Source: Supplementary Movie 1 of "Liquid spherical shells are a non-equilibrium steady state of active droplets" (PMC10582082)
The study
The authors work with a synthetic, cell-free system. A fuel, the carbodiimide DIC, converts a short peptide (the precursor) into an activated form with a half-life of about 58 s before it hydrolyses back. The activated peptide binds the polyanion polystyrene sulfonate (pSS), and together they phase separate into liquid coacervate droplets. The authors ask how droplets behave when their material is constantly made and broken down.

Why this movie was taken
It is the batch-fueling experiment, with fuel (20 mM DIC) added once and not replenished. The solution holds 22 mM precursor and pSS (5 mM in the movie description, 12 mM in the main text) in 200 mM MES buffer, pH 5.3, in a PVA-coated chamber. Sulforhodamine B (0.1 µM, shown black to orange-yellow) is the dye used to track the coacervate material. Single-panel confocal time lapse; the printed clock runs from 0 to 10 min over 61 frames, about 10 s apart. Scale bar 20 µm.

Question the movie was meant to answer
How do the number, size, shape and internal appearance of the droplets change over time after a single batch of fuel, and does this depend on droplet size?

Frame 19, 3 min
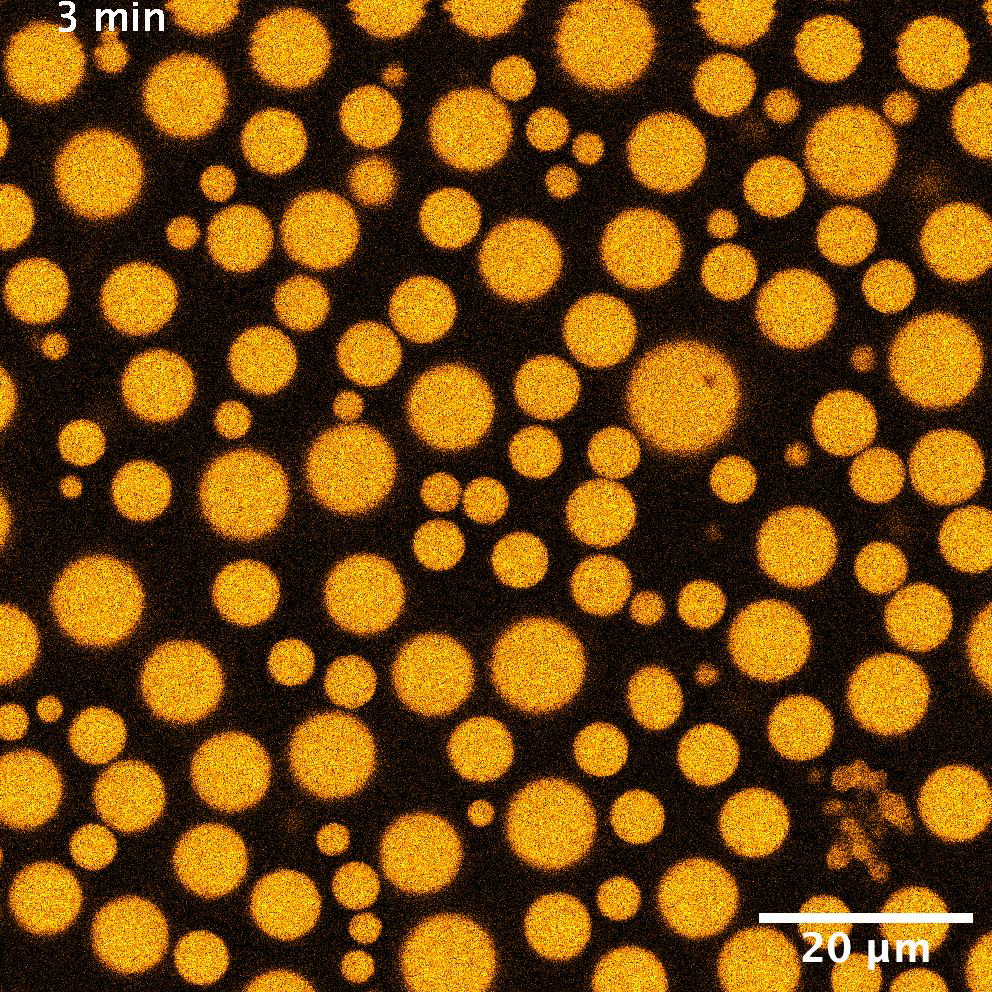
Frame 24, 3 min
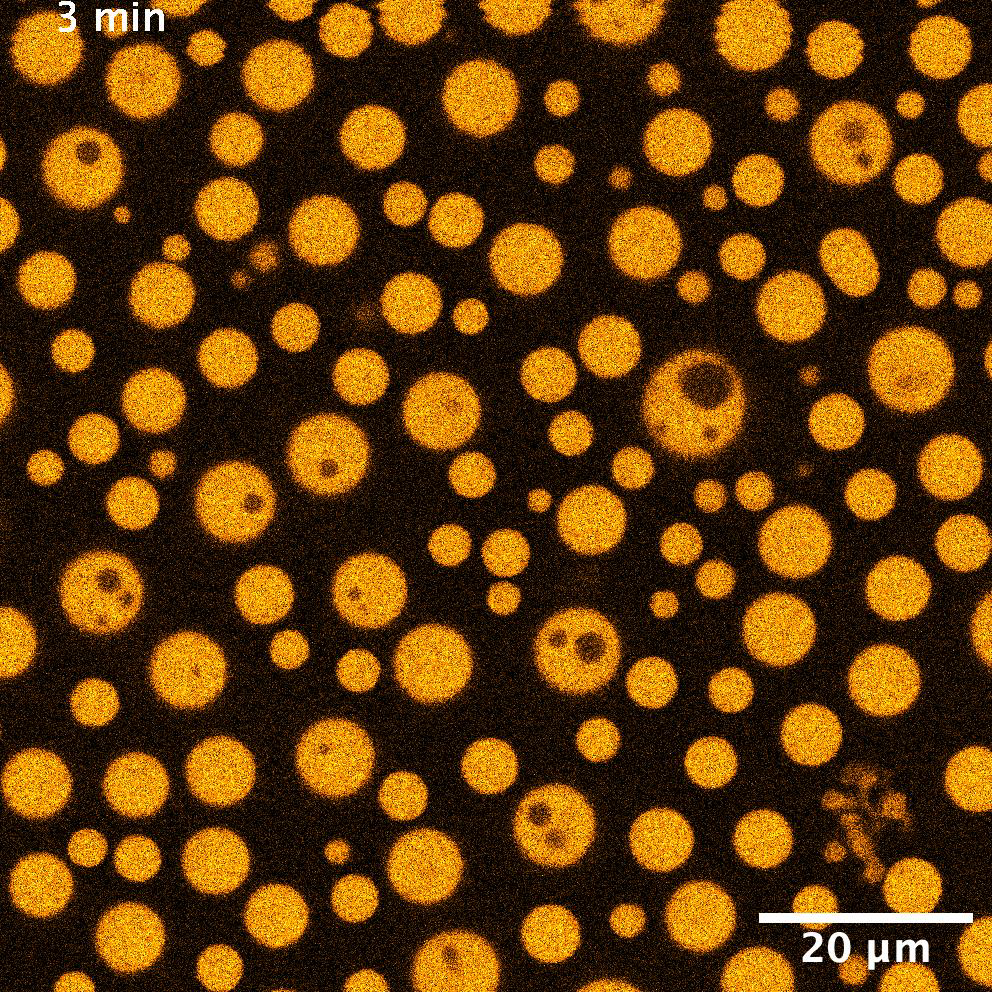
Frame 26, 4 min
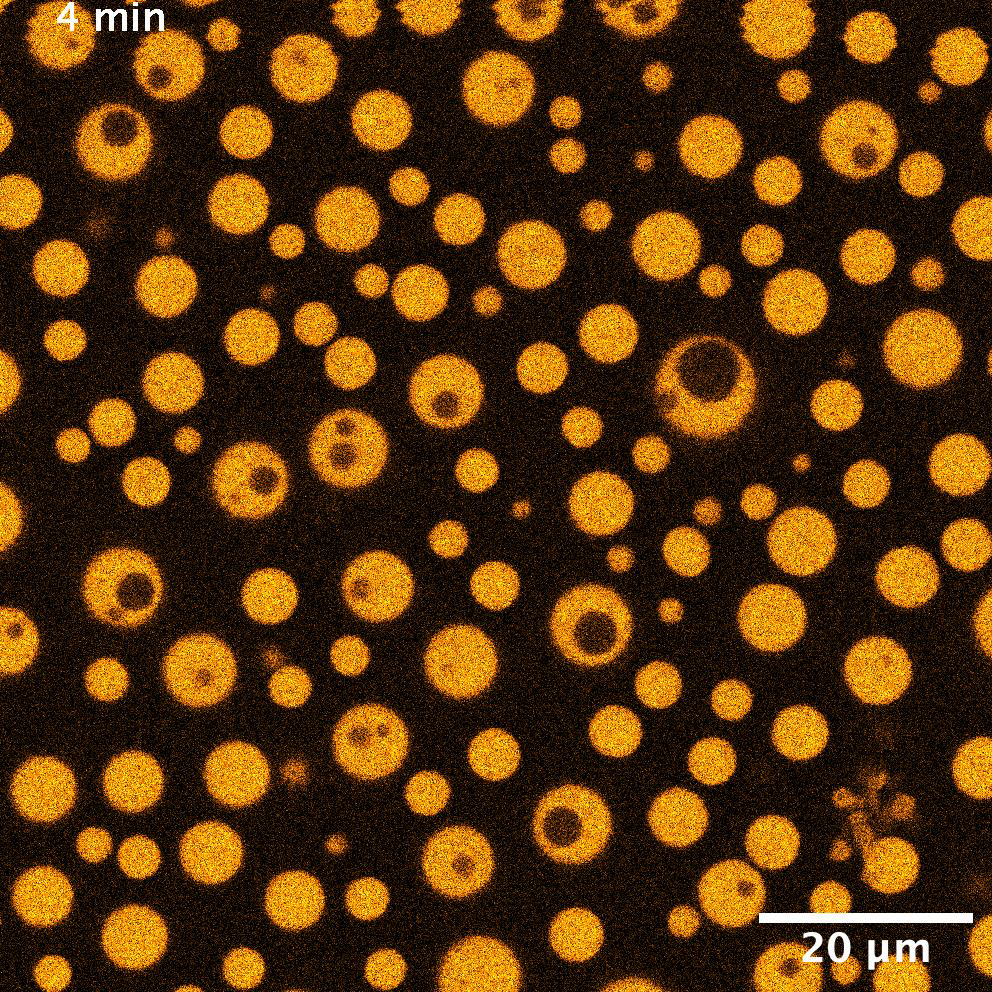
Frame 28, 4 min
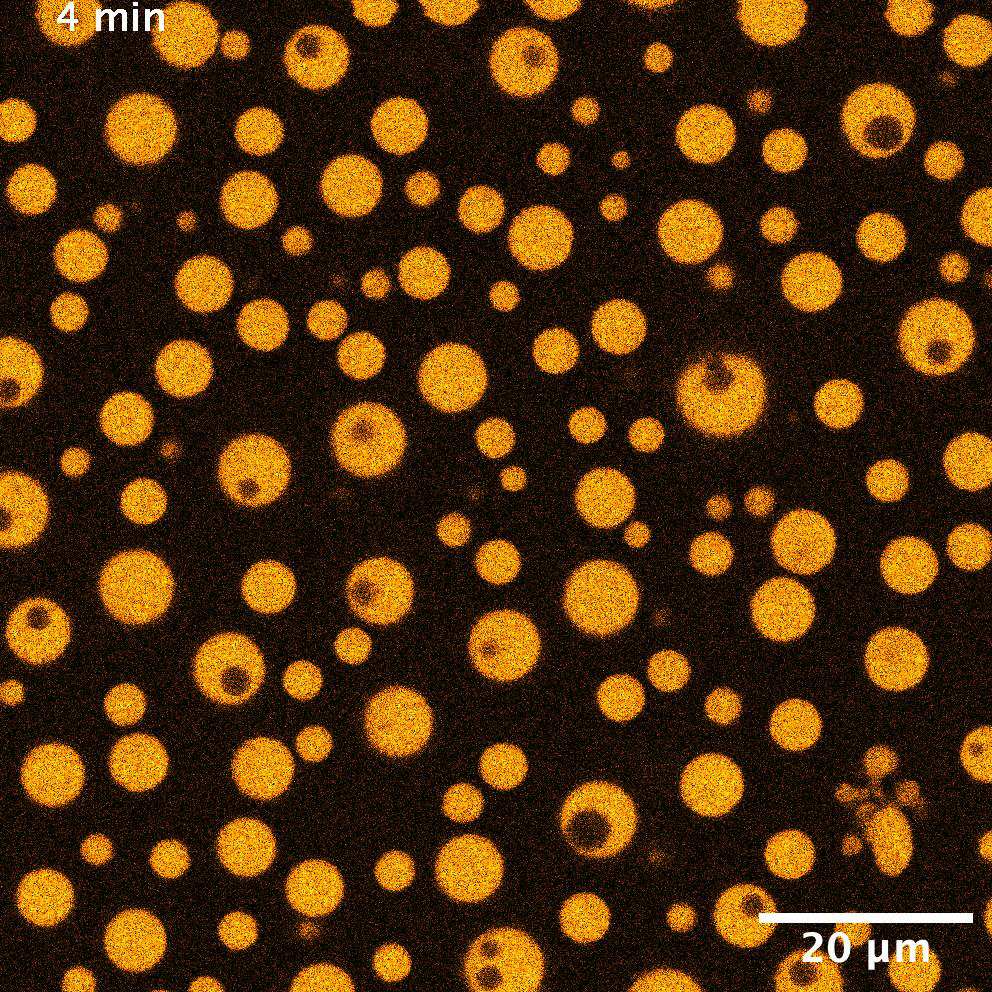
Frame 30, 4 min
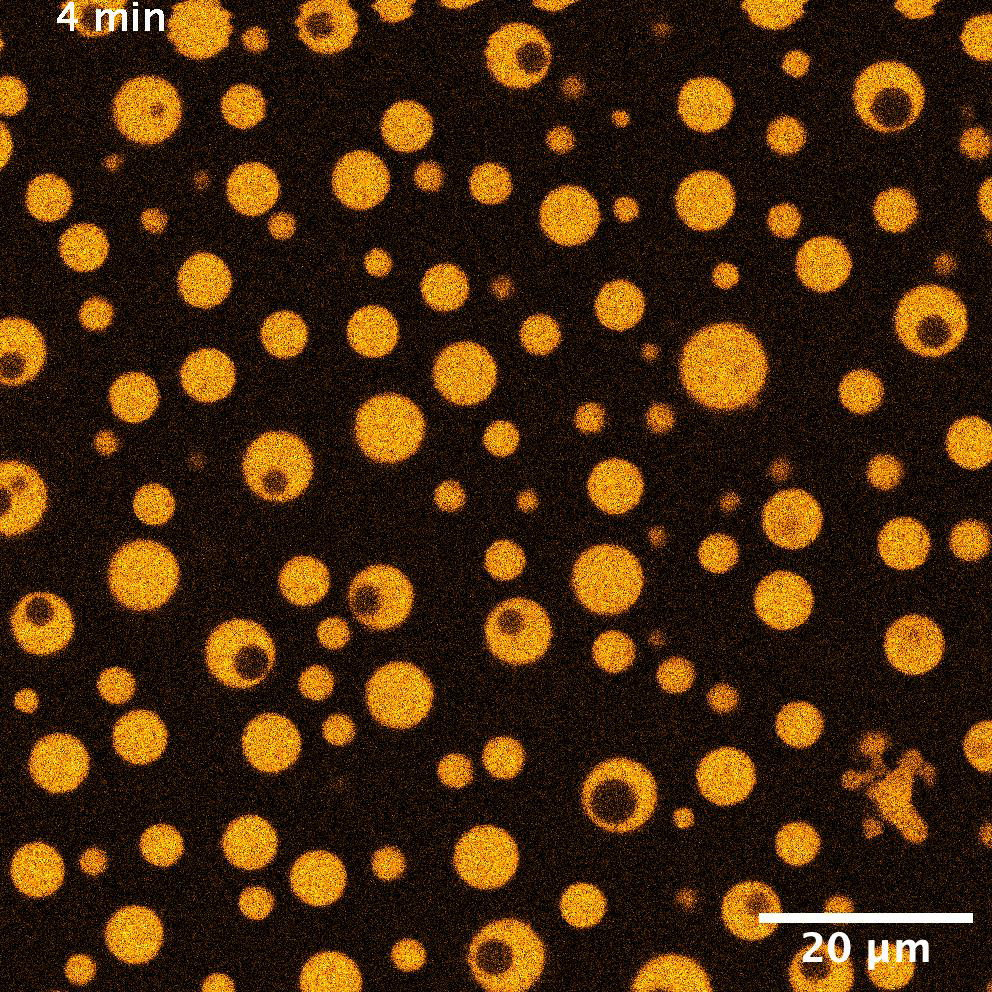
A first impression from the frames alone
Repeated fill-and-purge cycles in one droplet, resembling a relaxation oscillator, without fuel renewal. Seen: a cavity nucleates at frame 19, grows to about 6.6 µm, is a rim remnant at frame 28 and is gone by frame 30. Irregular, partly rod-like dark patches return at frame 31, become two cavities at 33 and one at 34-35. The droplet is filled again at 37-38 and has a small new cavity at 42. That is two completed cycles and the start of a third, roughly 70-90 s between purges. Inference: hydrolysis may repeatedly supersaturate the interior, with a threshold release each time. The patchy, non-round restart suggests many nuclei, or spinodal-like separation, rather than one seed.

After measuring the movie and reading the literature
Dissolving droplet empties and refills its hollow twice
As the fuel runs out, the largest droplet grows a watery hollow inside, bursts it into the surroundings, closes up and does it again, which the authors already describe and appear to show for this same droplet.

Two limits first. The oscillator claim needs several cycles, 3D volumes at about 1 s and altered hydrolysis rates; none can be had from this movie. And the volume test, clear in the named droplet, is mixed elsewhere.

The observation itself is right. In the largest droplet a dark spot appears at frame 19, several cavities follow, and by 27 there is one large off-centre cavity behind a thin wall. At 28 a notch is open to the solution; at 29 the droplet is solid. Irregular patches appear at 31, well above the unevenness of the solid droplet (s.d. 8.7 against about 3), become round cavities at 32-33 and one cavity by 34, gone by 38. A small third cavity appears at 42 and is lost at 43.

Did one cavity merely leave the focal plane? Very unlikely. Over the first purge the droplet lost 179 µm3, with 160-182 expected from emptying the cavity plus dissolution; over the second, 77 with 62-82 expected. The open notch is direct evidence for the first release. Against this, only 5 of 10 purge events across eight droplets match their expected range, and the first purge's fractional loss (37%) lies within that of solid, mostly smaller droplets (up to 39%). Spherical shape and one plane are assumed.

The event is not unique: 8 droplets emptied at least once, 2 of 8 twice. No cavity was seen in any of the 30 frames of the 10 mM fuel movie, nor a purge in sampled frames of the fuel-fed movies.

The interpretation is partly supported. Slow filling and abrupt release are seen. A hydrolysis drive and a thin-wall trigger are inferences; a thin, nearly centred shell in another droplet lasts several frames. "Oscillator" overstates one 90 s interval in a shrinking, run-down system. The restart at frame 31 cannot separate a few blurred nuclei from spinodal separation; the authors' own model already invokes a spinodal instability of the core.

The source paper reports the finding: vacuoles fuse, the interior is expelled when the coacervate around it is too thin, the shell collapses to a droplet, and this was "observed repeatedly" until dissolution. Fig. 2e appears to be this same droplet. Supplementary Fig. 2 shows the batch control without shells. The nearest outside paper, on enzyme-digested DNA droplets, reports repeated vacuole growth and popping; electrically driven coacervates do likewise.

Left over are timing, an approximate volume balance and a count. The event is real but already described, illustrated and explained, so it scores low.

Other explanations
1. One cavity moving in and out of focus (about 2%). For: single plane, and the first purge's fractional volume loss is inside the solid-droplet range. Against: open notch at 28, outer shrinkage of 179 µm3 in two frames after almost none in the preceding three (extrapolated 2), and cavities restarting as small spots.
2. A true relaxation oscillator with a defined period (about 5%). For: slow fill, fast release, repeat; two droplets show two purges. Against: one interval per droplet, shrinking amplitude, 6 of 8 purging droplets seen to purge once, system running down. Period scaling with size or rate cannot be tested.
3. Spinodal-like restart at frame 31 (about 15%, unresolved). For: irregular patches above noise; the paper's own model uses a spinodal instability of the droplet core (Supplementary Fig. 10 legend). Against: frames 32-33 show one or two round cavities, and a few blurred nuclei in 10 s look the same. The first cycle began with separate spots.
4. Cavity redissolving in place (about 2%). Against: notch and volume drop.
5. Fusion with a neighbour filling the hole (about 1%). Against: volume falls.

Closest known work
PMC10582082 (source, opened): apparently the same droplet, same expulsion, same repetition. Left over: approximate timing, volume balance and a count.
PMC10275875 (opened), nearest outside the source: enzyme-digested, shrinking DNA droplets show multiple cycles of vacuole growth and popping in certain larger droplets, period tens of minutes, up to 10 pops. Same cycle, different chemistry and time scale.
PMC4756681 (opened): repetitive vacuole nucleation, growth, fusion and expulsion in polylysine/DNA coacervates under an electric field.
PMC7560875 (opened): related fuel-driven RNA/peptide droplets form vacuoles, then fragment.
PMC11865504 (abstract only): oscillations in droplet number and size by a different process.
Nothing is left as a new phenomenon.

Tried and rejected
First segmentation gave no output, the next split hollow droplets; rebuilt in a check. A higher threshold broke the thin rim at frame 27, so its cycle 1 volumes are unusable. The volume test was extended to all 10 events and to solid controls: it works for the named droplet and is mixed elsewhere, as reported. Period against diameter was not attempted: two intervals only. Display fading is gradual and cannot make abrupt purges.

